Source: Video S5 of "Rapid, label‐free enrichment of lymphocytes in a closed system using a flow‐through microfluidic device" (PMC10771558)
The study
The authors build a PDMS device using controlled incremental filtration to separate lymphocytes from other cells in human leukapheresis samples. In each element a central (retentate) channel is flanked by two side (filtrate) channels, connected by rows of filtration gaps. "Separator" and "concentrator" elements have different size thresholds.

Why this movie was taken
A peristaltic pump drives the flow and generates pressure pulses. A dilute red blood cell suspension, unlabelled, is filmed in greyscale with a 30 mL pulse dampener at the device input; companion movies use none, 5 mL or 10 mL. Flow is 5 mL/min. Concentrator and separator elements appear at different magnifications; their order is not stated. No scale bar or clock is visible in the frames seen; channels are about 140 µm deep. Frame interval is not given.

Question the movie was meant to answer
How do the cells and the flow behave in the channels and at the gaps during pumping with this dampener?

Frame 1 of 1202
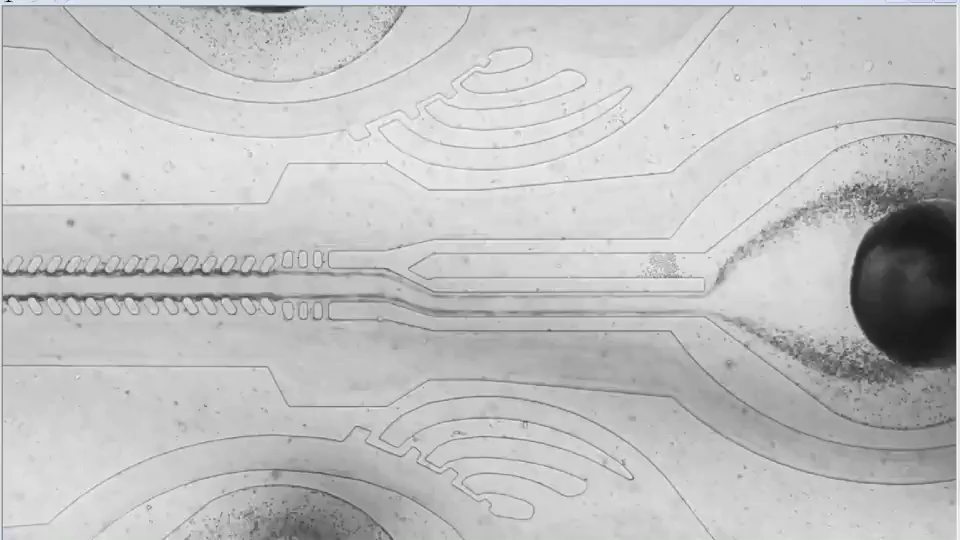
The system is a stream of human red blood cells driven past a size-based filter. These cells are roughly 8 µm, disc-shaped, without a nucleus and highly deformable, so orientation and pressure as well as size can influence whether they cross a gap. Slanted posts line both sides of the central retentate channel. In controlled incremental filtration, a little wall-side fluid leaves through each gap, and cells too large to follow it stay behind, becoming enriched along the channel edge. Pump pulses could disturb this by changing the balance of flow between channels or pushing cells into gaps. The movie tests how steady cells and flow remain with the dampener, reportedly 30 mL.

Here most visible red cells are already being retained: they form two dense bands beside the posts, scalloped in step with the gaps, while the filtrate channels hold few. This suggests a concentrator near its retentate outlet, though flow direction is not shown by one frame. The bands stay separate past the last posts, then spread around a clearer core toward the round port, probably slowing as the chamber widens. A patch of cells in the apparently closed pocket beside the outlet channel probably sits in nearly stagnant fluid. Pulsation cannot be judged yet.

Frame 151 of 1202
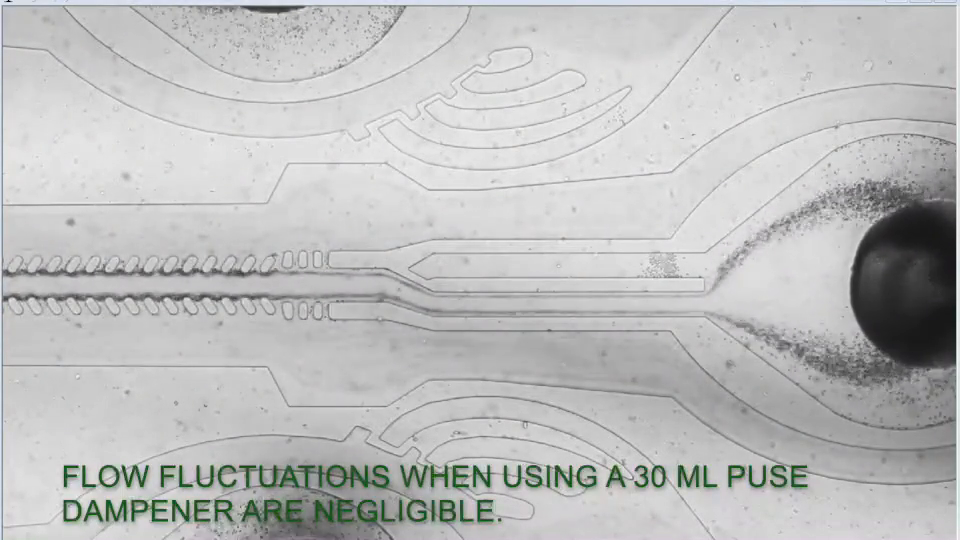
The red cells are being retained and carried off in a steady state: the two dense bands still hug the posts, keep their scalloping, and leave the same cell-poor core through the outlet. On-screen labels now confirm a concentrator element and a 30 mL dampener.

Constant band position through the interval suggests that the split between fluid leaving through the gaps and fluid staying in the retentate channel is holding. Pulses would show here. In the companion movie without a dampener, both cell streams are thrown sideways about every 31 frames and spill through the gaps; here they stay in place through several such periods. A few specks in the gaps and beside the straight posts are probably single red cells leaking through, without a surge. In the wider port chamber, the streams keep their paths around the clear core.

The patch of cells in the side pocket has barely rearranged, so the fluid there is nearly stagnant. It does not gauge damping, because the equivalent patch also keeps its arrangement without a dampener. The steady bands agree with the authors' caption that fluctuations are negligible.

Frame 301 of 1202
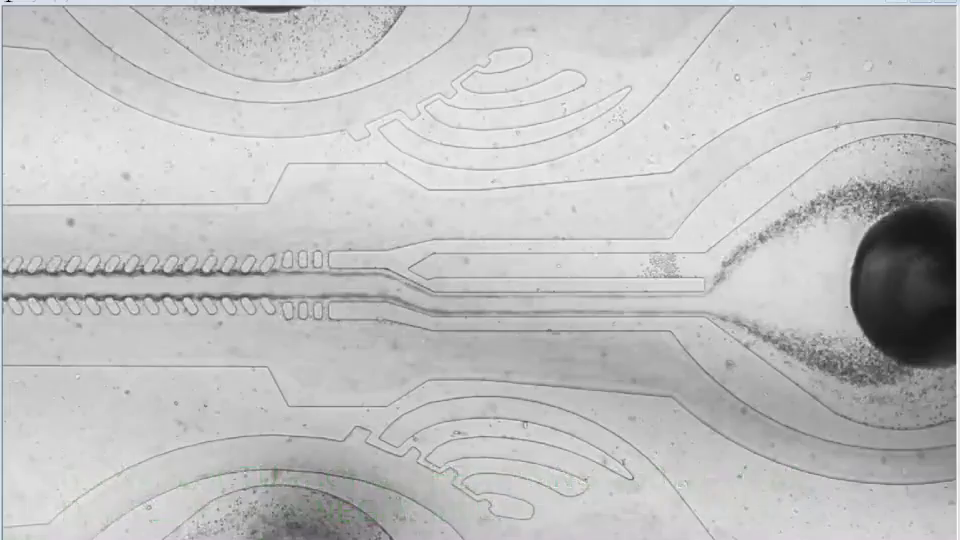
Red cell retention continues without visible disturbance. The two cell bands keep their scalloped edges along the posts and their separation around the cell-poor core, then follow the same diverging paths into the port chamber. Within these fixed outlines, the fine grain of the bands and plumes varies, as expected if new cells keep replacing those leaving. The steady pattern therefore probably reflects a continuing balance between wall-side fluid lost through the gaps and fluid kept in the centre, rather than stopped flow. By contrast, the patch in the side pocket keeps its shape and place, so the fluid there stays nearly stagnant.

The filtrate channel on one side is persistently greyer, with faint lengthwise streaks. These could be a few red cells that crossed the gaps, blurred by fast flow, though uneven lighting may explain the overall shade. No periodic surge of cells enters the filtrate channels. Where the two streams slow in the port chamber, a faint sideways wobble remains near the pump rhythm of about 31 frames, roughly a twentieth to a tenth of its size without a dampener. Damping is therefore strong, though perhaps not complete.

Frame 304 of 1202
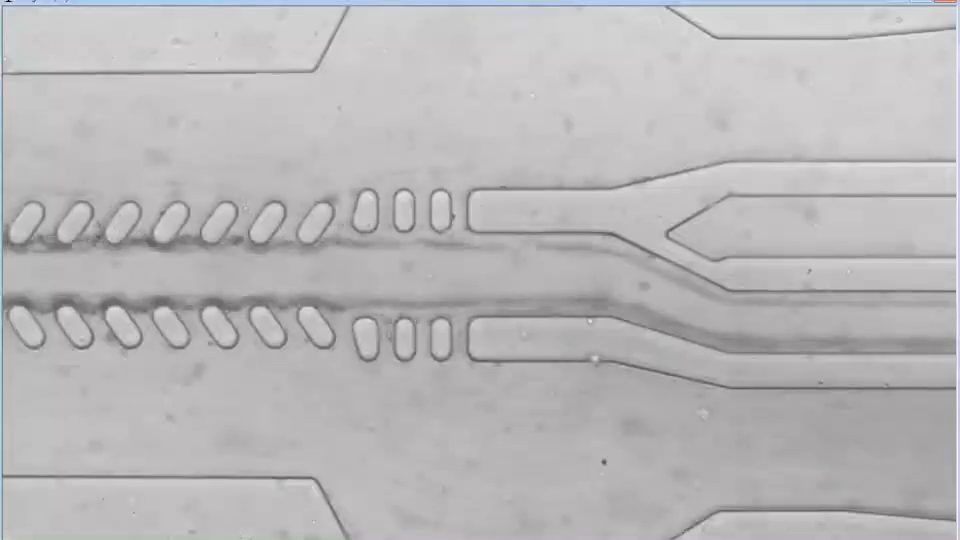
The movie has cut to a closer view of the same concentrator outlet, so the changed picture is not a response of the red cells to flow. Retention continues: the cells still run as two bands beside the slanted posts, dipping toward each gap and turning back at the next post tip. This suggests that fluid entering the gaps draws the streams outward, while most cells stay in the retentate.

Beyond the slanted posts the bands smooth out and run slightly off the walls, probably because sideways drainage weakens there; hydrodynamic lift on deformable cells may add to this. Both bands then follow the bend without mixing into the cell-poor core, as expected for laminar flow. One band is fainter than the other here, perhaps from uneven cell supply or focus. The cells blur into streaks, consistent with fast flow during each exposure. Faint streaks in the filtrate channels leave minor cell loss possible, and this single view cannot test pulsation.

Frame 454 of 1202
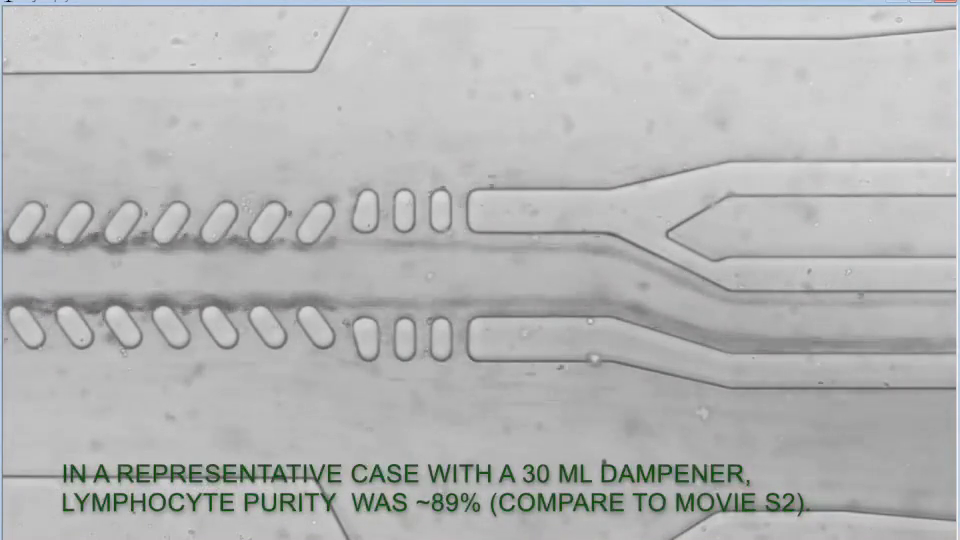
The red cells keep being retained in the same two bands, which hold their scalloped paths past the slanted posts and follow the outlet bend around an unchanged cell-poor core. The balance of drainage through the gaps therefore appears stable. One band stays fainter throughout, so a brief dip in cell supply is unlikely; a lasting uneven feed or focus difference is more plausible.

Retention is not perfect. Small dark specks, probably single red cells, keep appearing in the gaps and beside the posts, and most have gone or been replaced three frames later. They are therefore mostly passing through rather than lodged, though a few on one side seem to linger. They stay sharper than the streaked cells in the bands, so they probably move more slowly. No build-up follows, arguing against progressive clogging.

The caption's ~89% lymphocyte purity comes from a separate separation, not these red cells; the authors give only ~73% without a dampener. The companion movie suggests why: each undamped pulse carries the cell bands through the gaps into the filtrate channels. Nothing like that happens here.

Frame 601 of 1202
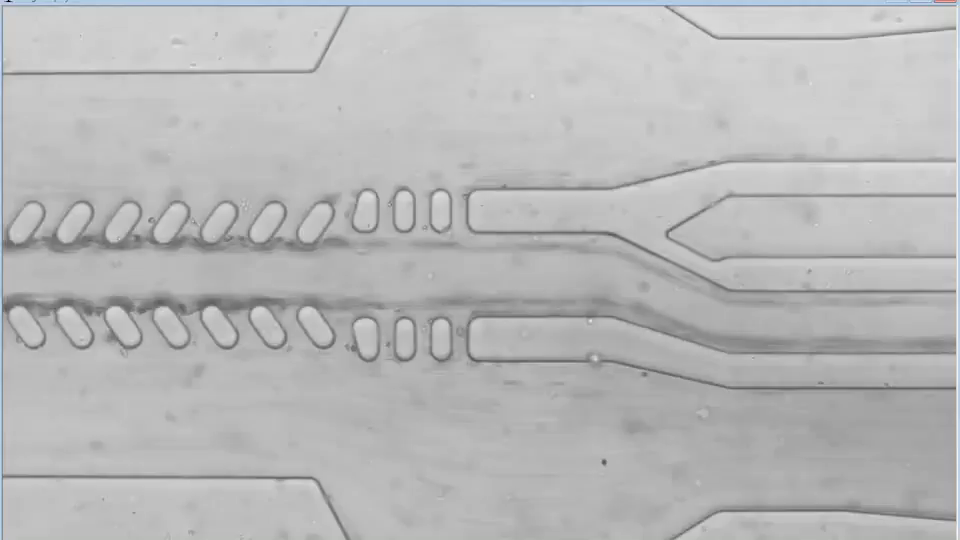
The red cells are still being retained along the same two paths, so the split between retained and drained fluid appears to hold. The scalloped bands, the cell-poor core and the route round the bend all keep their places. Their density varies in small clumps, without the pump's rhythm, which probably reflects uneven cell arrival rather than pulsing.

A minor leak continues at a roughly constant level. Dark specks, probably red cells, sit in gaps between slanted posts and around the straight posts; their amount fluctuates from frame to frame but shows no trend across this close view. Streaks look clearer in the filtrate channels after the caption disappears, which could be a sharper image rather than more cells. Cells at the very edge of a band probably lie within the thin layer drawn into a gap; bending or turning edge-on would ease their passage. The bands never surge outward with them. Without a dampener, the same region empties and refills with cells about every 31 frames, so pulses of that size are absent here.

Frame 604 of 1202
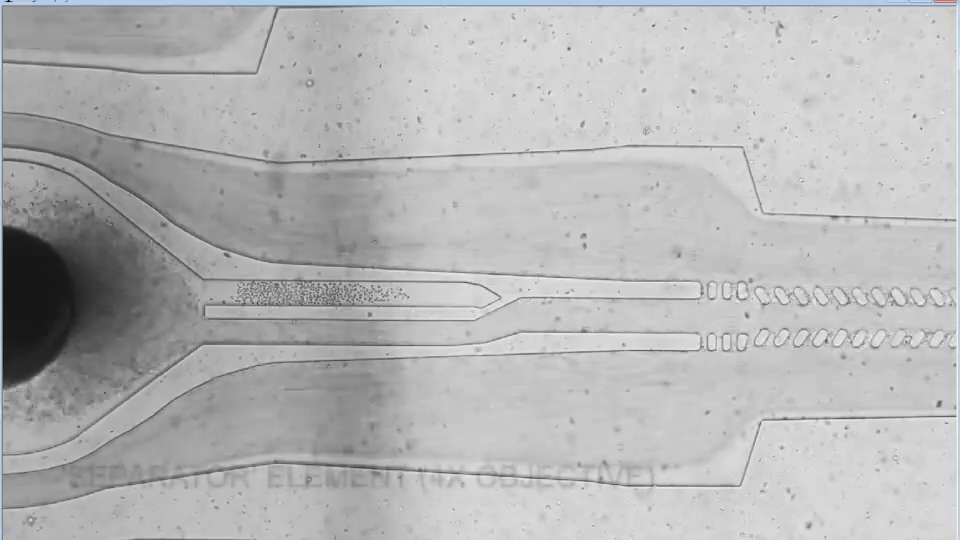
The view has cut to a separator element, now labelled, so the red cells' new distribution reflects a different filter, not a response to the pump. Here the cells are no longer sorted into two dense bands. Both filtrate channels carry a broad grey haze with fine streaks, bounded by a clearer margin along the outer walls, and the port chamber is diffusely filled, without the paired plumes around a clear core. The grey is therefore probably suspended red cells; the darker stripe crossing solid walls too is a lighting effect. Small specks fill many gaps between the slanted posts, probably red cells on their way into the filtrate.

This fits a larger size cutoff than the concentrator's: most red cells probably follow fluid through the gaps, while larger leukocytes would be retained. In related devices the cutoff is set by the fraction of flow drained at each gap rather than by gap width (PMC9376077). The clear margins probably mark cell-free or slow fluid where the channels widen. Individually resolved cells fill part of a closed-ended side pocket, again suggesting near-stagnant fluid. Stability during pumping cannot be judged from this first view.

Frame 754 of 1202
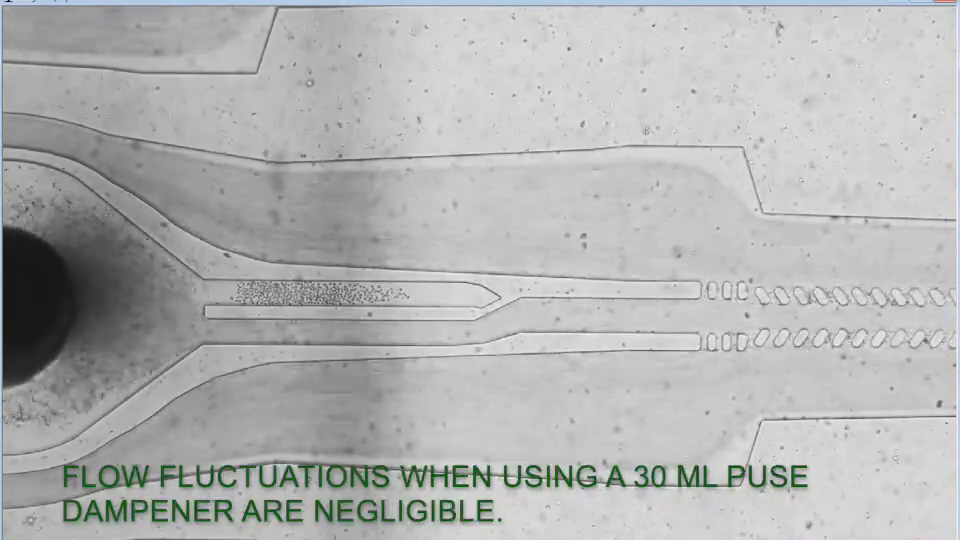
The red cells keep passing through the separator in an apparently steady distribution. Their grey haze still fills both filtrate channels and stops at the same clear outer margins, while the fine streaks within it differ from sample to sample, so cells are probably being replaced by flow rather than standing still. The specks in the slanted gaps also keep changing, as expected if red cells continually cross into the filtrate. Many of the sharp specks elsewhere never move and also lie over solid walls; they are not useful tracers.

With no dense bands here, a brief shift in the split between channels is harder to see than in the concentrator. The edges of the haze are the better gauge. Without a dampener, its outer margin at the widening and its edge beside the divider walls shift with every pulse; here neither shows a visible rhythmic shift. This supports the caption's negligible fluctuations.

The cells in the dead-end side pocket also keep their arrangement, thinning toward its closed tip; they have probably settled in nearly still fluid.

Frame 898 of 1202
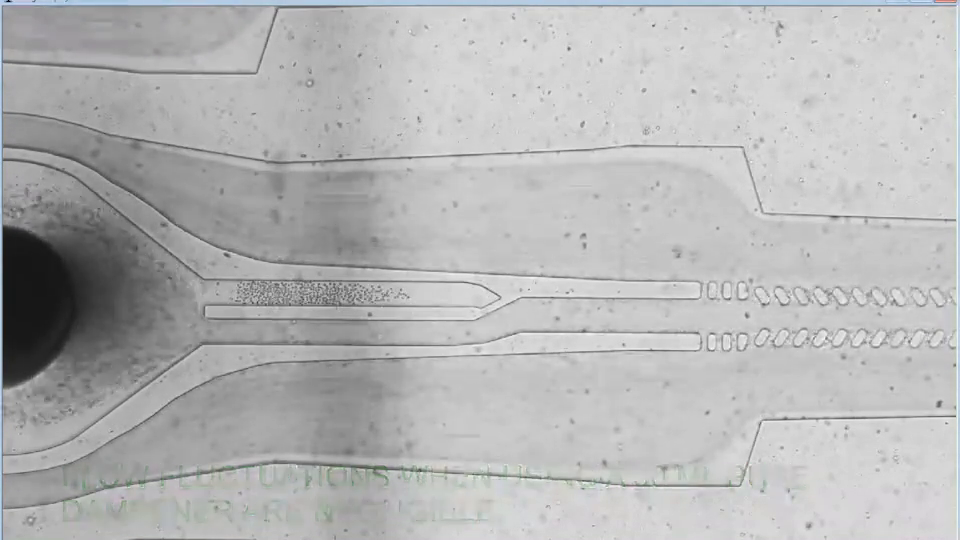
The red cells show no visible change in how the separator distributes them. Their haze still fills the filtrate channels and keeps the same clear edge where the better-seen channel widens, while its faint streaks vary from sample to sample. Cells therefore probably keep flowing through at a steady split between filtrate and retentate. No rhythm near the pump's period is detectable in the haze edges or in the cells crossing the slanted gaps, whereas both are detectable without a dampener. A few sharper dashes in the latest view appear as the caption fades and could be video encoding, so they are not evidence of a surge.

The cells in the dead-end pocket have not moved. Red cells are too large to diffuse far, so once settled they would mostly move only if fluid pushed them. Their stillness shows that this pocket is cut off from the main stream, not that pulses are absent: in the undamped companion movie the equivalent cells also keep their arrangement, with at most a tiny reversible shift.

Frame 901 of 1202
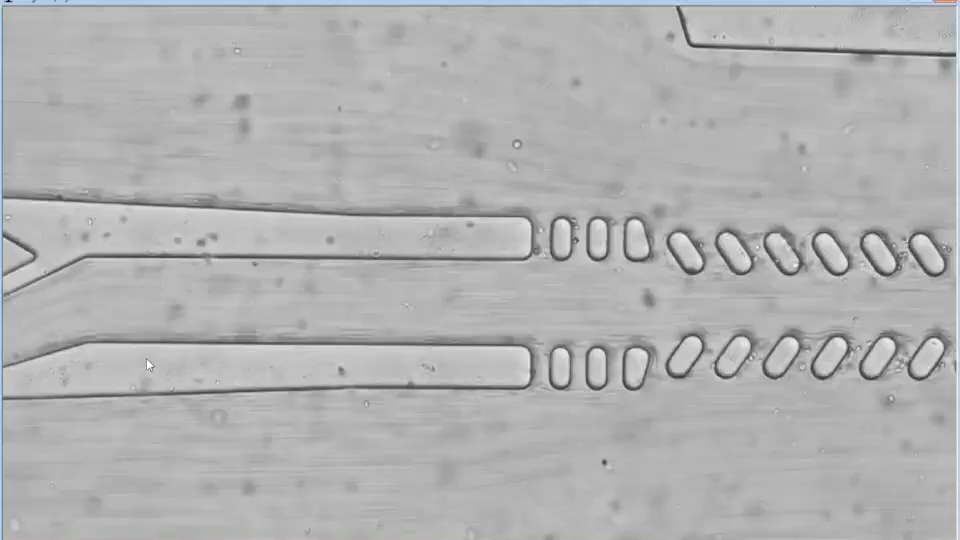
The movie has cut to a closer view of what looks like the same separator outlet, so the change is not a response of the red cells to flow. Fine streaks parallel to the channels now run through both filtrate channels and the central retentate channel, strengthening the reading that the earlier haze was red cells, blurred by fast flow. The retentate has no paired dense bands or cell-poor core, as expected if most red cells can follow fluid through these gaps instead of being held back and concentrated.

Along the divider walls, the streaks are darker and more distinct, probably because cells move more slowly there. Small, sharp specks lie in the gaps between the slanted posts and beside the straight ones. These are probably single red cells crossing from retentate to filtrate, resolved because they move more slowly than the streaked cells. Bright specks on the face of one slanted post are probably attached cells or debris. Larger blurred spots also lie over solid walls, so they are not flowing cells. This first close view cannot test pulsation.

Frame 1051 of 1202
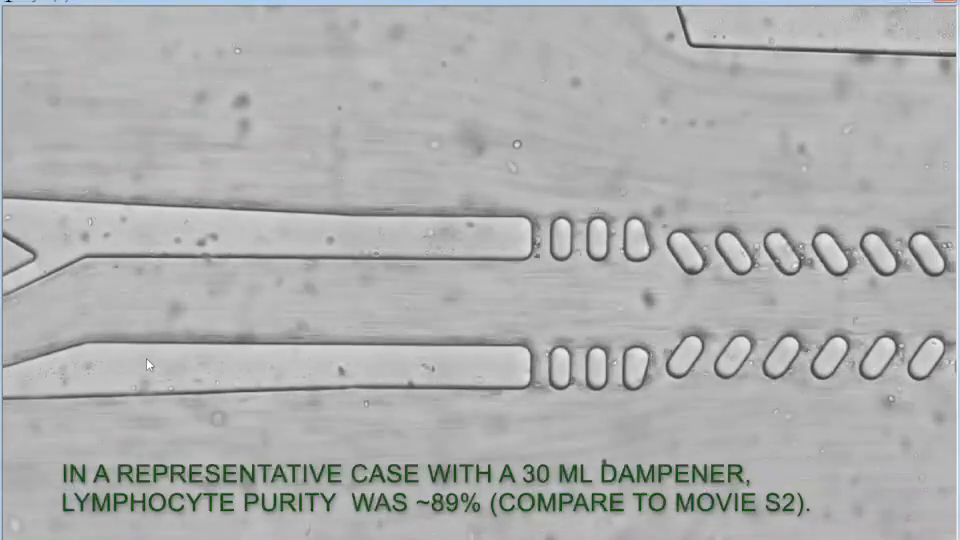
The separator shows no visible change in how it carries the red cells, and the labels now confirm the element. Fine streaks still run parallel to the walls in the retentate and both filtrate channels, with their detail differing from sample to sample, as expected if cells are being replaced by fast, laminar flow. The darker streaks along the divider walls stay in place and do not widen, so nothing suggests a lasting shift in how fluid divides between channels.

Red cells keep crossing the gaps. The small specks between the slanted posts are almost entirely replaced within three frames, and those beside the straight posts also come and go. They are probably single red cells in transit, and no build-up follows.

Lymphocyte purity probably depends on this element's cutoff: lymphocytes would pass with the filtrate while larger leukocytes stay behind, and pulses could force some of those through. The movie contains no identifiable leukocytes to test that.

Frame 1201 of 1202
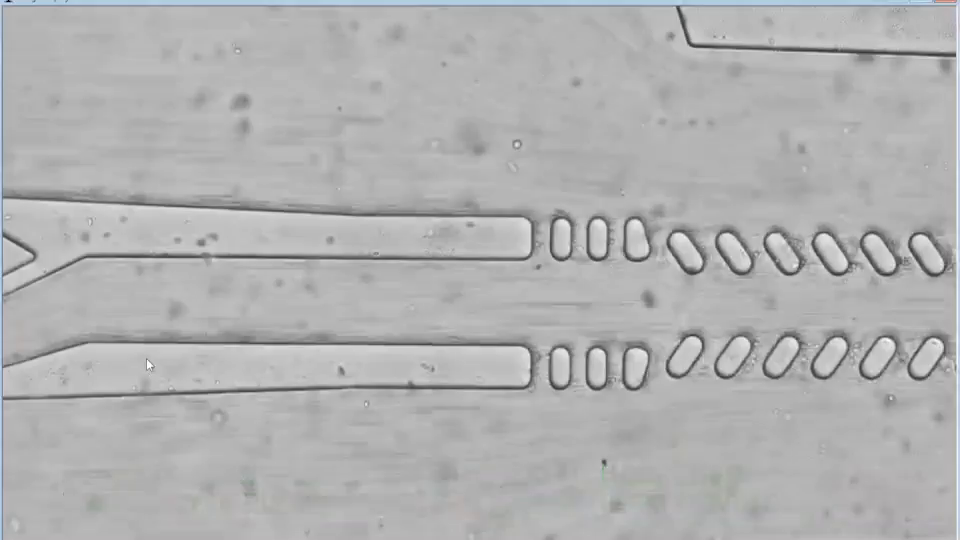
The red cells continue to move through the separator without a visible change in their distribution. Fine wall-parallel streaks fill the retentate and both filtrate channels and vary from sample to sample, while the darker near-wall layer along the dividers stays narrow. This fits continuing laminar flow with a steady split between channels. Streaks look slightly crisper at the end, but the caption is fading then, so this need not mean a change in cell speed or number.

The specks between the slanted posts are still replaced within a few frames, so red cells are crossing rather than clogging the gaps; only a few specks on one post stay fixed. Their traffic varies only weakly near the pump's rhythm, barely above background and less than half as strongly as without a dampener.

Across the movie, the concentrator kept most red cells in two stable bands, whereas the separator let them spread into the filtrate. Neither pattern visibly surged, while the undamped companion movie surges about every 31 frames. This is good evidence for effective damping, apart from a faint remaining wobble in the concentrator's port chamber.

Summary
Human red blood cells flow through a filter that drains a little wall-side fluid through each gap. Cells able to follow this fluid leave, while the others gather along the retentate edges. In related devices the drained fraction, rather than gap width, sets the size cutoff (PMC9376077), so pressure pulses that change the flow split could change it.

In the concentrator (frames 1–301, closer view 304–601), most visible red cells stayed in two dense bands scalloped along the slanted posts. The bands kept a cell-poor core between them round the outlet bend and, in the wide view, into the port chamber. Single probable red cells kept slipping through gaps at a roughly constant level, without build-up.

In the separator (frames 604–898, closer view 901–1201), red cells spread through retentate and filtrate as a streaked haze, probably because its cutoff lets them through. Specks in the slanted gaps were replaced within about three frames, so cells were crossing rather than lodging. Cells in the dead-end pockets hardly moved. The major changes in pattern came with cuts between views, not with a visible flow response.

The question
Largely answered. With the 30 mL dampener, red cells and flow stay nearly steady. Without a dampener (Video S2), the concentrator's cell streams swing sideways about every 31 frames and spill into the filtrate channels; a rhythm this slow would not be missed here. With 30 mL, the swing of the streams in the port chamber falls to roughly a twentieth to a tenth of that, just above background. With 5 mL it is clearly larger; with 10 mL one stream swings about twice as far and the other about equally. Cell traffic at the concentrator's gaps shows no detectable pulse. The separator's haze edges are also steady, although they shift with undamped pulses; its gap traffic retains at most a weak rhythm. This supports the authors' caption of negligible fluctuations. Effects on lymphocyte separation are not tested by these red cells.

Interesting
1. Beyond the concentrator's slanted posts, the red cell bands run slightly off the walls (304–601). The end of sideways drainage probably explains most of this, and wall lift, known for deformable red cells (PMC4179788), may contribute. Confidence is moderate for the offset, low for lift. Compare normal with glutaraldehyde-stiffened red cells at several flow rates.

2. Sharp specks in the separator's slanted gaps (901–1201) turn over within three frames while the gaps stay clear on average. They are probably red cells crossing more slowly than the streaked cells; a few fixed specks on one post are probably attached cells or debris. Confidence is high for turnover, moderate for identity. Label red cell membranes and film at high speed to measure crossing rate and cell shape.

3. In the separator's dead-end pocket, red cells keep their arrangement and thin toward the closed tip (604–898). In the undamped movie they fill the pocket to its tip, yet also keep their arrangement, so filling history probably sets the pattern and pulses barely reach it. Such pockets could trap cells and reduce recovery. Confidence is high for the stable pattern, moderate for settling. Film the filling, focus through the depth, and repeat with density-matched medium.

